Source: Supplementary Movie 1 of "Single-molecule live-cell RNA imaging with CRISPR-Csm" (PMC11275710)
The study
The authors develop smLiveFISH, a way to see single, unmodified endogenous RNA molecules in living cells. A catalytically inactive, GFP-tagged CRISPR-Csm complex is expressed together with many guide RNAs tiled along one target mRNA, so that many GFP copies gather on each molecule. They use it to follow individual mRNAs in human cells.

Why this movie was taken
To compare NOTCH2 mRNA (which encodes a cell-surface receptor protein) in live U2OS cells with and without puromycin, a translation inhibitor that releases mRNA from the nascent polypeptide. Left: untreated. Right (by implication from the caption): 275 µM puromycin, about 60 min after addition. Greyscale is the GFP channel; bright spots are taken as single NOTCH2 mRNAs labelled with 48 guides against the 3'UTR. Csm complex expressed without guides gives only a homogeneous signal. The complex has no nuclear localization signal. Widefield microscopy, 100× objective, 10 frames per second, clock in seconds (0.0 to 24.9 s). Scale bar 5 µm.

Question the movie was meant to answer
How do individual NOTCH2 mRNAs move in living cells, and does blocking translation affect their movement?

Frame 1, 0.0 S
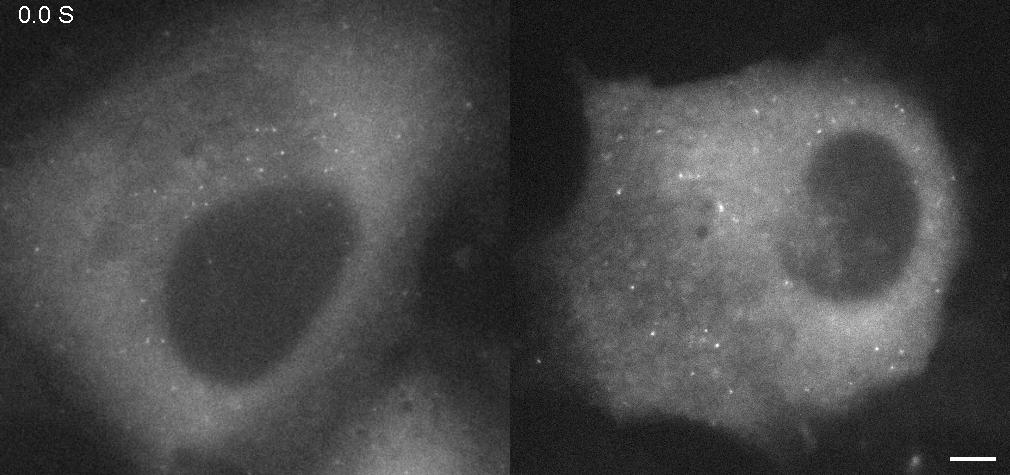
NOTCH2 mRNA is made in the nucleus and exported to the cytoplasm, where ribosomes translate it into a cell-surface receptor. For receptors of this class, the emerging signal peptide is known to bring the ribosome to the endoplasmic reticulum (ER), so each translating mRNA should be tethered to that membrane through its ribosomes and nascent chains. Puromycin ends those chains prematurely and releases the mRNA, so the experiment asks whether translation is what restrains its movement.

In both U2OS cells, single mRNAs stand out as points where many GFP-Csm complexes gather on one 3'UTR, above a cytoplasmic haze that is probably mostly unbound complex. The nuclei are dark because the complex lacks a nuclear localization signal and is probably too large to enter freely, so nuclear NOTCH2 RNA would largely escape detection. The few faint points over the nuclei may lie in cytoplasm above or below.

In the untreated cell, many mRNAs sit in the cytoplasm along one side of the nucleus, some in short rows, a pattern compatible with ER association, although the ER is unlabelled; others are scattered out toward its edges. In the puromycin-treated cell, mRNAs are scattered out toward the cell edge, with a few brighter groups. These are different cells, and one frame cannot reveal mobility, so release from the ER remains a prediction.

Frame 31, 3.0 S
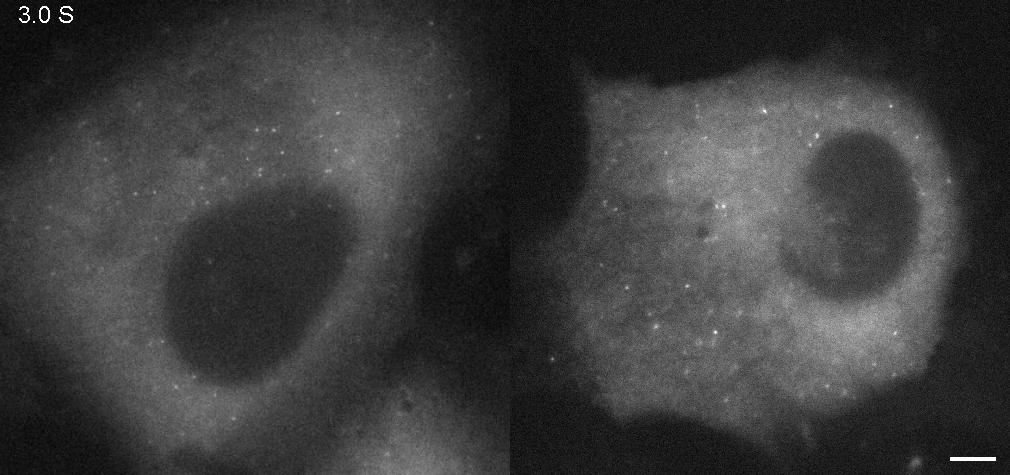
The untreated cell contains two kinds of NOTCH2 mRNA, held and free. Over 3 s, rather more than half of its bright mRNAs stay within about 0.3 µm, including the pair and neighbouring points beside the nucleus. Toward the cell's margins, other mRNAs wander and change place from frame to frame. The held ones are probably tethered through ribosomes and nascent chains at the ER, although cytoskeletal binding could look the same. The free ones may be between rounds of translation: in U2OS cells, another ER-targeted mRNA was nearly immobile while translating and mobile when not [PMC12727531].

The puromycin-treated cell has lost most of the held class, and fewer than one in ten of its bright mRNAs keep their place. Near its edge, one spot smears at 0.5 s and then becomes two or more shifting points, while the short row nearer the nucleus breaks up and fades by 3.0 s. Fading more likely reflects movement out of focus than RNA decay, and the splitting probably separates overlapping mRNAs. Displacements of about a micron in 3 s are what unhindered mRNA diffusion would give, so they need no residual binding. One cell per condition cannot prove a drug effect.

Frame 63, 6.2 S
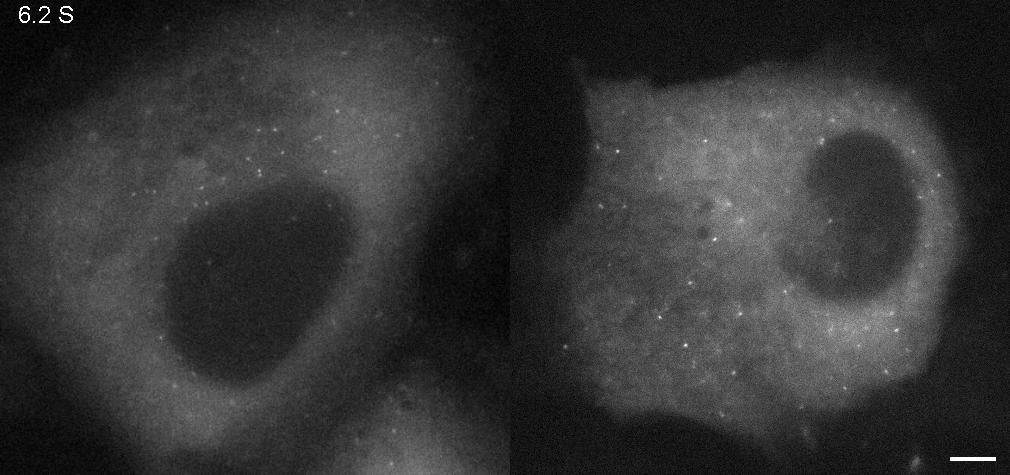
The untreated cell still holds about half of its bright NOTCH2 mRNAs in place: the same pair and the close doublet beside the nucleus have shifted little after more than 6 s. That persistence fits stable tethering better than slow wandering, with ribosomes and nascent chains at the ER the likely anchor. One mRNA beyond this group begins to creep away from the nucleus, covering about 0.9 µm since 3.0 s while its neighbours stay put. It may be bound to a moving ER tubule or hauled slowly along the cytoskeleton.

The puromycin-treated cell keeps reshuffling its mRNAs. A close pair in its central cytoplasm is down to one prominent point by 4.1 s, and that point has dimmed almost in place by 6.2 s. The dark, vacuole-like bodies beside it stay put, so cell drift cannot explain the rearrangement. Bleaching alone is also a poor fit, because other mRNAs come into focus meanwhile.

Release is not uniform, however. One mRNA near the upper cytoplasm barely moves from 4.6 to 6.2 s, and a point over the nucleus flickers within about a micron. Ribosome-independent binding or local confinement probably holds some of them, and the latter point could lie above or below the nucleus.

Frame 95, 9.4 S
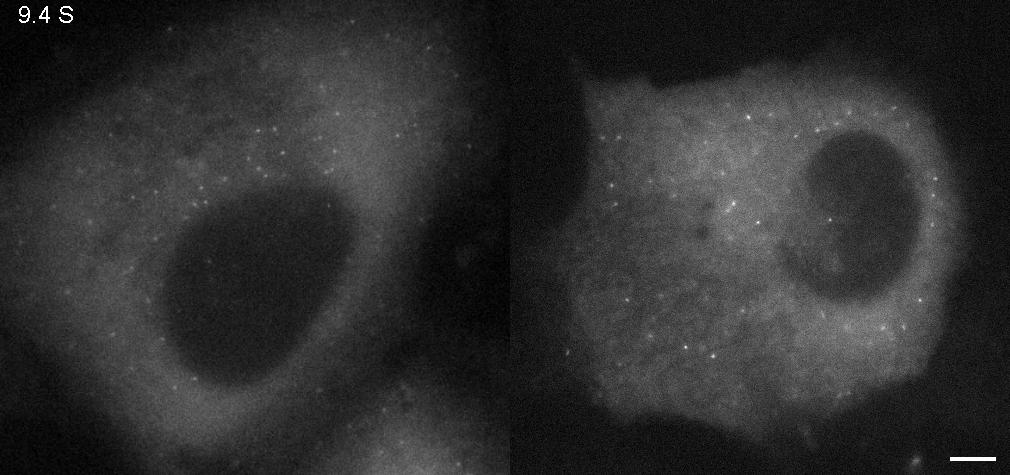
The untreated cell continues to hold many of its NOTCH2 mRNAs: the pair and several neighbours beside the nucleus return to nearly the same positions at 9.4 s, while the close doublet has separated from about 0.6 to 1.1 µm. That local give fits tethers on a flexible membrane such as the ER, though the anchor remains unseen. The creeping mRNA nearby moves another 1.2 µm away from the nucleus, so a held mRNA can also be carried slowly.

The puromycin-treated cell contains mRNAs with different mobility. One bright point in the lower cytoplasm stays within a fraction of a micron throughout, and so does the point over the nucleus. Another, between the vacuole-like bodies and the nucleus, appears to shift about 1.5 µm toward the nucleus, if it is the same molecule. Ordinary diffusion would cover that distance in 3 s, so motor transport is not needed. The brighter group nearby stays put and brightens, probably as its mRNAs come into focus or overlap.

The still mRNAs are the exceptions: about one in ten of the treated cell's bright mRNAs keep their place across this interval, against about six in ten in the untreated cell. Losing nascent chains probably frees most mRNAs, while ribosome-independent contacts or incomplete release hold a few.

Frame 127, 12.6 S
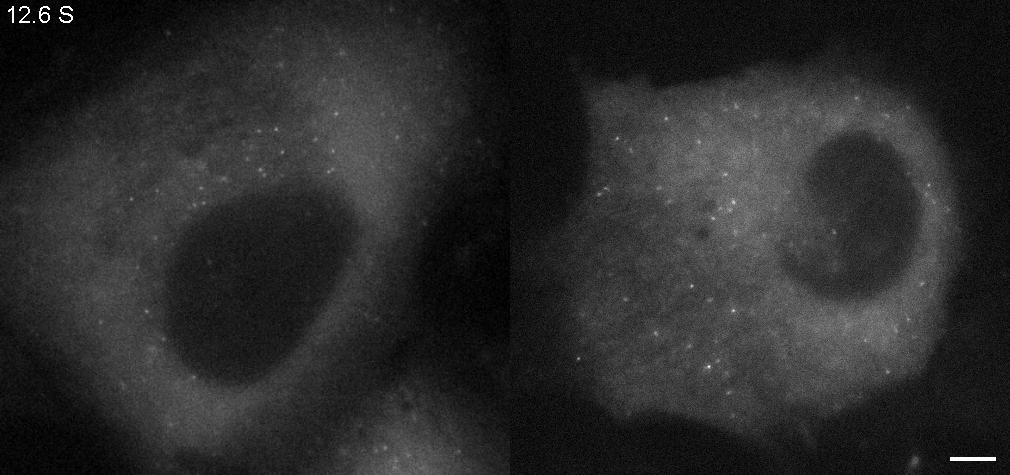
The puromycin-treated cell shows that some slow-looking NOTCH2 mRNAs are not fixed, while the untreated cell still holds many of its own in place: the pair beside the untreated nucleus is essentially unmoved after more than 12 s. The untreated mRNA that had been creeping outward advances a further 0.8 µm, slowing by about 12 s.

In the treated cell, one of two lower cytoplasmic mRNAs travels about 1.5 µm in small steps, and the one over the nucleus shifts by a similar distance. Those distances match ordinary diffusion of this cell's mRNAs (about 0.14 µm² per second), close to the slower component reported for β-actin mRNA [PMC4764586], so special hindrance is not needed. The other lower mRNA, about 3 µm away, moves only about 0.3 µm, so it is genuinely restrained. The mRNA that had shifted toward the nucleus is lost from view by 10.5 s, probably by leaving focus.

One bright member of the group beside the vacuole-like bodies hardly moves as neighbours come and go, so whole-cell drift does not explain the other movements. It could be a ribosome-independent anchor or an mRNA assembly. The contrast supports translation-dependent tethering, still from one cell per condition.

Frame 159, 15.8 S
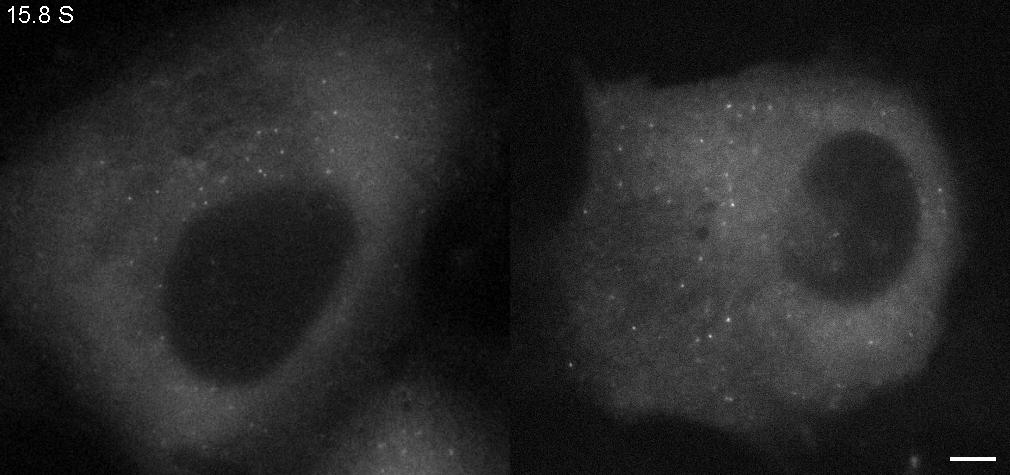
The puromycin-treated cell shows free and restrained NOTCH2 mRNAs side by side. In the lower cytoplasm, the mRNA that had been travelling closes from about 3 to just over 1 µm from its neighbour by 14.2 s. The two overlap briefly at 14.6 s, separate again, and remain distinct points about 1.2 to 1.5 µm apart to 15.8 s. This looks like a chance approach; they repeatedly resolve, so nothing shows that they bind.

Beside the vacuole-like bodies, one bright mRNA shifts only about 0.3 µm, while a point just below it appears, disappears and reappears within about a second. Such different behaviour so close together points to a local anchor rather than uniformly stiff cytoplasm; puromycin-resistant membrane or cytoskeletal binding is possible. The mRNA over the nucleus only jitters within less than a micron, so its earlier shift did not become sustained travel.

In the untreated cell, the pair, the close doublet and several neighbours still hold their places after almost 16 s. The mRNA that had crept outward now stays within about 0.4 µm, as if re-anchored. Fainter mRNAs nearer the margins keep moving, so tethering there is common but not universal.

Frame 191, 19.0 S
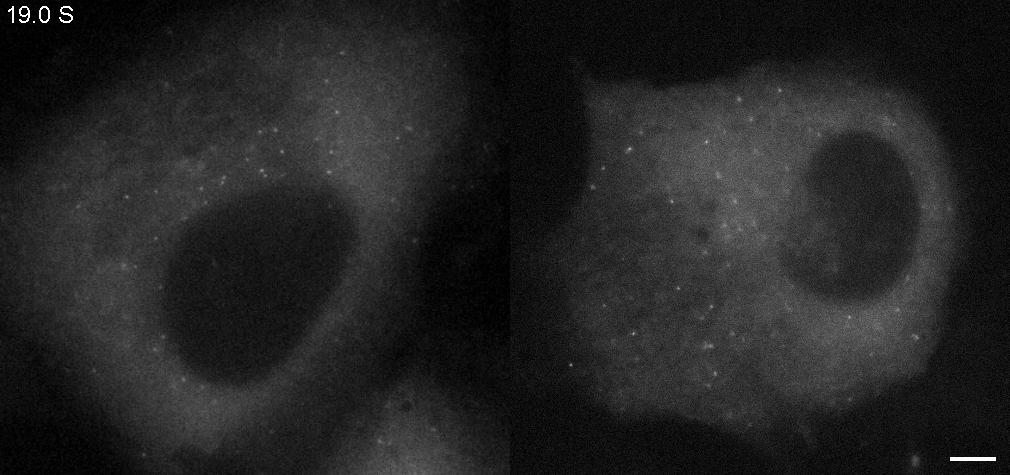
The puromycin-treated cell is still trading mRNAs in and out of focus, yet some stay fixed without ongoing translation. At its outer edge, one mRNA jitters by only about 0.3 µm throughout. It appears to be the same molecule that moved nearly 3 µm inward in the first 5 s and then wandered, so it has probably been caught by cortical cytoskeleton, peripheral membrane or a thin, confining margin.

Beside the vacuole-like bodies, the long-held mRNA dims in place while a faint point 2.5 µm away brightens, stays put from 16.9 to 17.9 s, then fades. Because both positions were already occupied, this is probably small movement in depth rather than a jump or RNA decay. The mRNA over the nucleus shifts about 1 µm and is lost by 17.9 s, so its confinement was temporary. In the lower cytoplasm, the two neighbouring mRNAs drift to about 2 µm apart by 17.6 to 18.0 s, then close until they can hardly be resolved at 18.6 to 19.0 s. Such parting and return fits two molecules moving independently in a small region, with no sign of lasting association.

The untreated cell's pair and most perinuclear neighbours remain in place after 19 s. Translation-dependent tethering remains the best explanation there, with a second, puromycin-resistant restraint likely for a minority of mRNAs in the treated cell.

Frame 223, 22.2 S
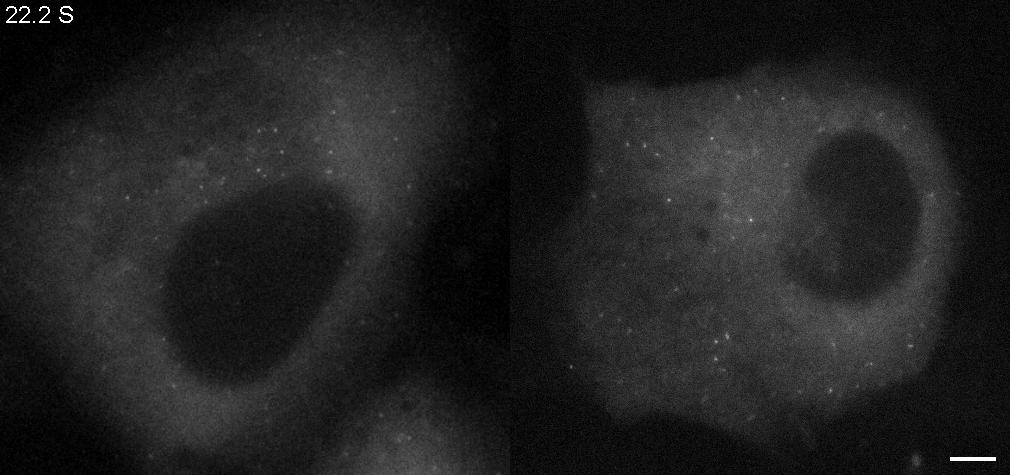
The puromycin-treated cell keeps mRNAs of different mobility close together. Beside the vacuole-like bodies, two mRNAs about 3 µm apart are bright together at 21.7 s; by 22.2 s one is lost while the other persists, having moved only about 0.7 µm. Seeing both at once favours separate molecules moving in depth over one hopping between sites. Two more in the central cytoplasm and the one at the outer edge stay within about 0.5 µm, so restraint without ongoing translation occurs at several separate places. It still involves a minority: only about one in seven bright mRNAs keeps its place from 19.0 to 22.2 s, against more than half in the untreated cell. Incomplete release by puromycin could contribute.

In the lower cytoplasm, mRNAs remain freer: two points within about 1 µm at 20.6 s are nearly 2 µm apart by 22.2 s, if tracked correctly, which suggests a passing encounter rather than stable binding.

The untreated cell still holds its pair and most perinuclear neighbours, with the doublet giving only slightly, while fainter mRNAs toward its margins move and fade. Both cells therefore contain held and free mRNAs; what differs is the proportion, and the difference is large.

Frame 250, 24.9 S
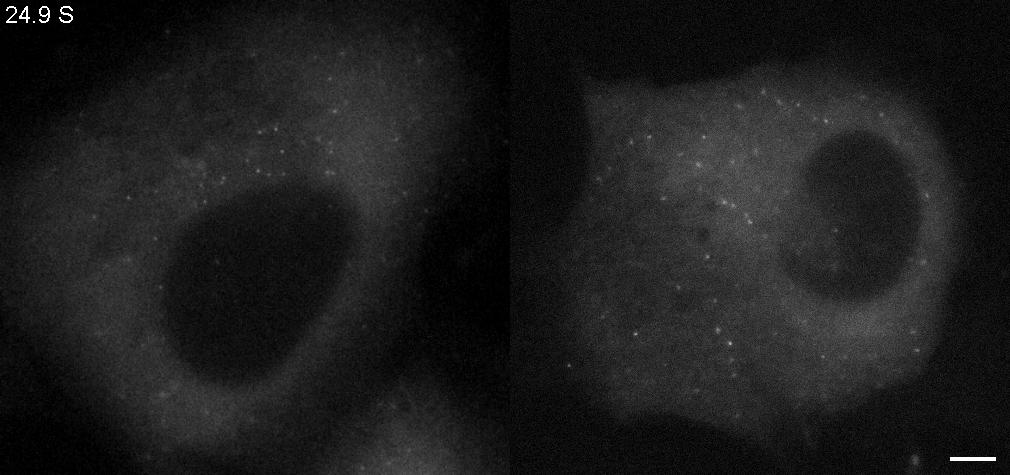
The untreated cell ends the movie with its perinuclear NOTCH2 mRNAs still held: the pair, the close doublet, now about 1.2 µm apart, and nearby points keep their layout to 24.9 s. Toward its margins, others still come and go. One of these, well away from the nucleus, is visible at 23.6 s, fades, and is next clear at 24.9 s about 0.7 µm away if it is the same molecule, so it is probably a freer mRNA.

The puromycin-treated cell keeps both behaviours. In its lower cytoplasm, two mRNAs about 1 µm apart at 23.6 s seem to overlap as one brighter spot at 24.0 s, then lie nearly 2 µm apart at 24.9 s. If they are the same molecules, this again favours a passing encounter over stable binding. A point is visible again over the nucleus, within about 0.7 µm of where one was lost, so that mRNA may have left focus and come back. The outer-edge mRNA moves only about 0.2 µm, while several points form a short row beside the vacuole-like bodies, compatible with a shared membrane or filament.

Translation therefore probably supplies most of the restraint, but not all. Testing that requires an ER marker, proof of ribosome release and many tracked cells.

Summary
Ribosomes translate NOTCH2 mRNA into a membrane receptor. In known secretory-pathway biology, signal peptides bring such ribosomes to the ER, so the nascent chains can tether the mRNA there. Puromycin releases those chains.

The untreated cell contains held and free mRNAs. Over 3 s, 50 to 60% of its bright mRNAs stayed within about 0.3 µm, mostly beside the nucleus. A perinuclear pair kept its layout from 0.0 to 24.9 s, and the close doublet gave slightly. One nearby mRNA crept about 2.7 µm outward by 12 s, then held. Toward the margins, other mRNAs diffused freely.

In the puromycin-treated cell, only about 10% of bright mRNAs stayed in place over 3 s. The rest wandered at about 0.14 µm² per second, much like the untreated cell's free mRNAs, so puromycin seems to shift mRNAs from the held to the free class. A minority stayed confined, in the upper cytoplasm, beside the vacuole-like bodies and, late on, at the outer edge.

Translation therefore probably supplies most of the restraint. The diffuse GFP-Csm haze and many spots dimmed in both cells, probably by bleaching, so disappearance is not evidence of RNA decay.

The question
The movie answers it in part. Untreated NOTCH2 mRNAs are a mixture, with a perinuclear group held for the whole movie and a mobile group farther out. In the treated cell nearly all are mobile, and few arrangements survive 3 s. Another ER-targeted mRNA in U2OS cells behaves alike: about 86% confined normally, 79% mobile after puromycin [PMC12727531].

This supports a role for translation in restraining the mRNA. It does not prove one, because there is one cell per condition, the cells differ in shape, and the treated cell was not seen before the drug. The ER is unlabelled and ribosome release is not shown. Puromycin also speeds β-actin mRNA [PMC4764586], whose protein is not made at the ER, so greater mobility alone does not identify the ER as the anchor.

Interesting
1. In the treated cell, mRNAs are about twice as dense beside the vacuole-like bodies as in the cytoplasm overall, forming a short row at 24.9 s. Haze is also brighter there, so greater cell thickness may explain part of this; RNA-binding proteins, membrane or filaments might hold some. Ribosome-independent ER retention is known for some mRNAs [PMC3362647]. Confidence in the enrichment is moderate; its cause is unknown. Test with ER, lysosome and microtubule markers, nocodazole, and harringtonine as a second inhibitor.

2. In the untreated cell, one point over the nucleus can be followed throughout: it stays within about 0.1 µm for 14 s, then drifts about 0.75 µm by 24 s. It could be an mRNA on the outer nuclear membrane, which is continuous with the ER, or RNA inside the nucleus. Confidence in its motion is high, in its location low; test with 3D imaging and an envelope marker.

3. At the treated cell's outer edge, one mRNA moves nearly 3 µm inward in the first 5 s, wanders until about 14 s, then stays within about 0.3 µm to the end. It is followed almost continuously, so a switch from mobile to confined is fairly secure; the cause is not. Test with actin and ER labelling.

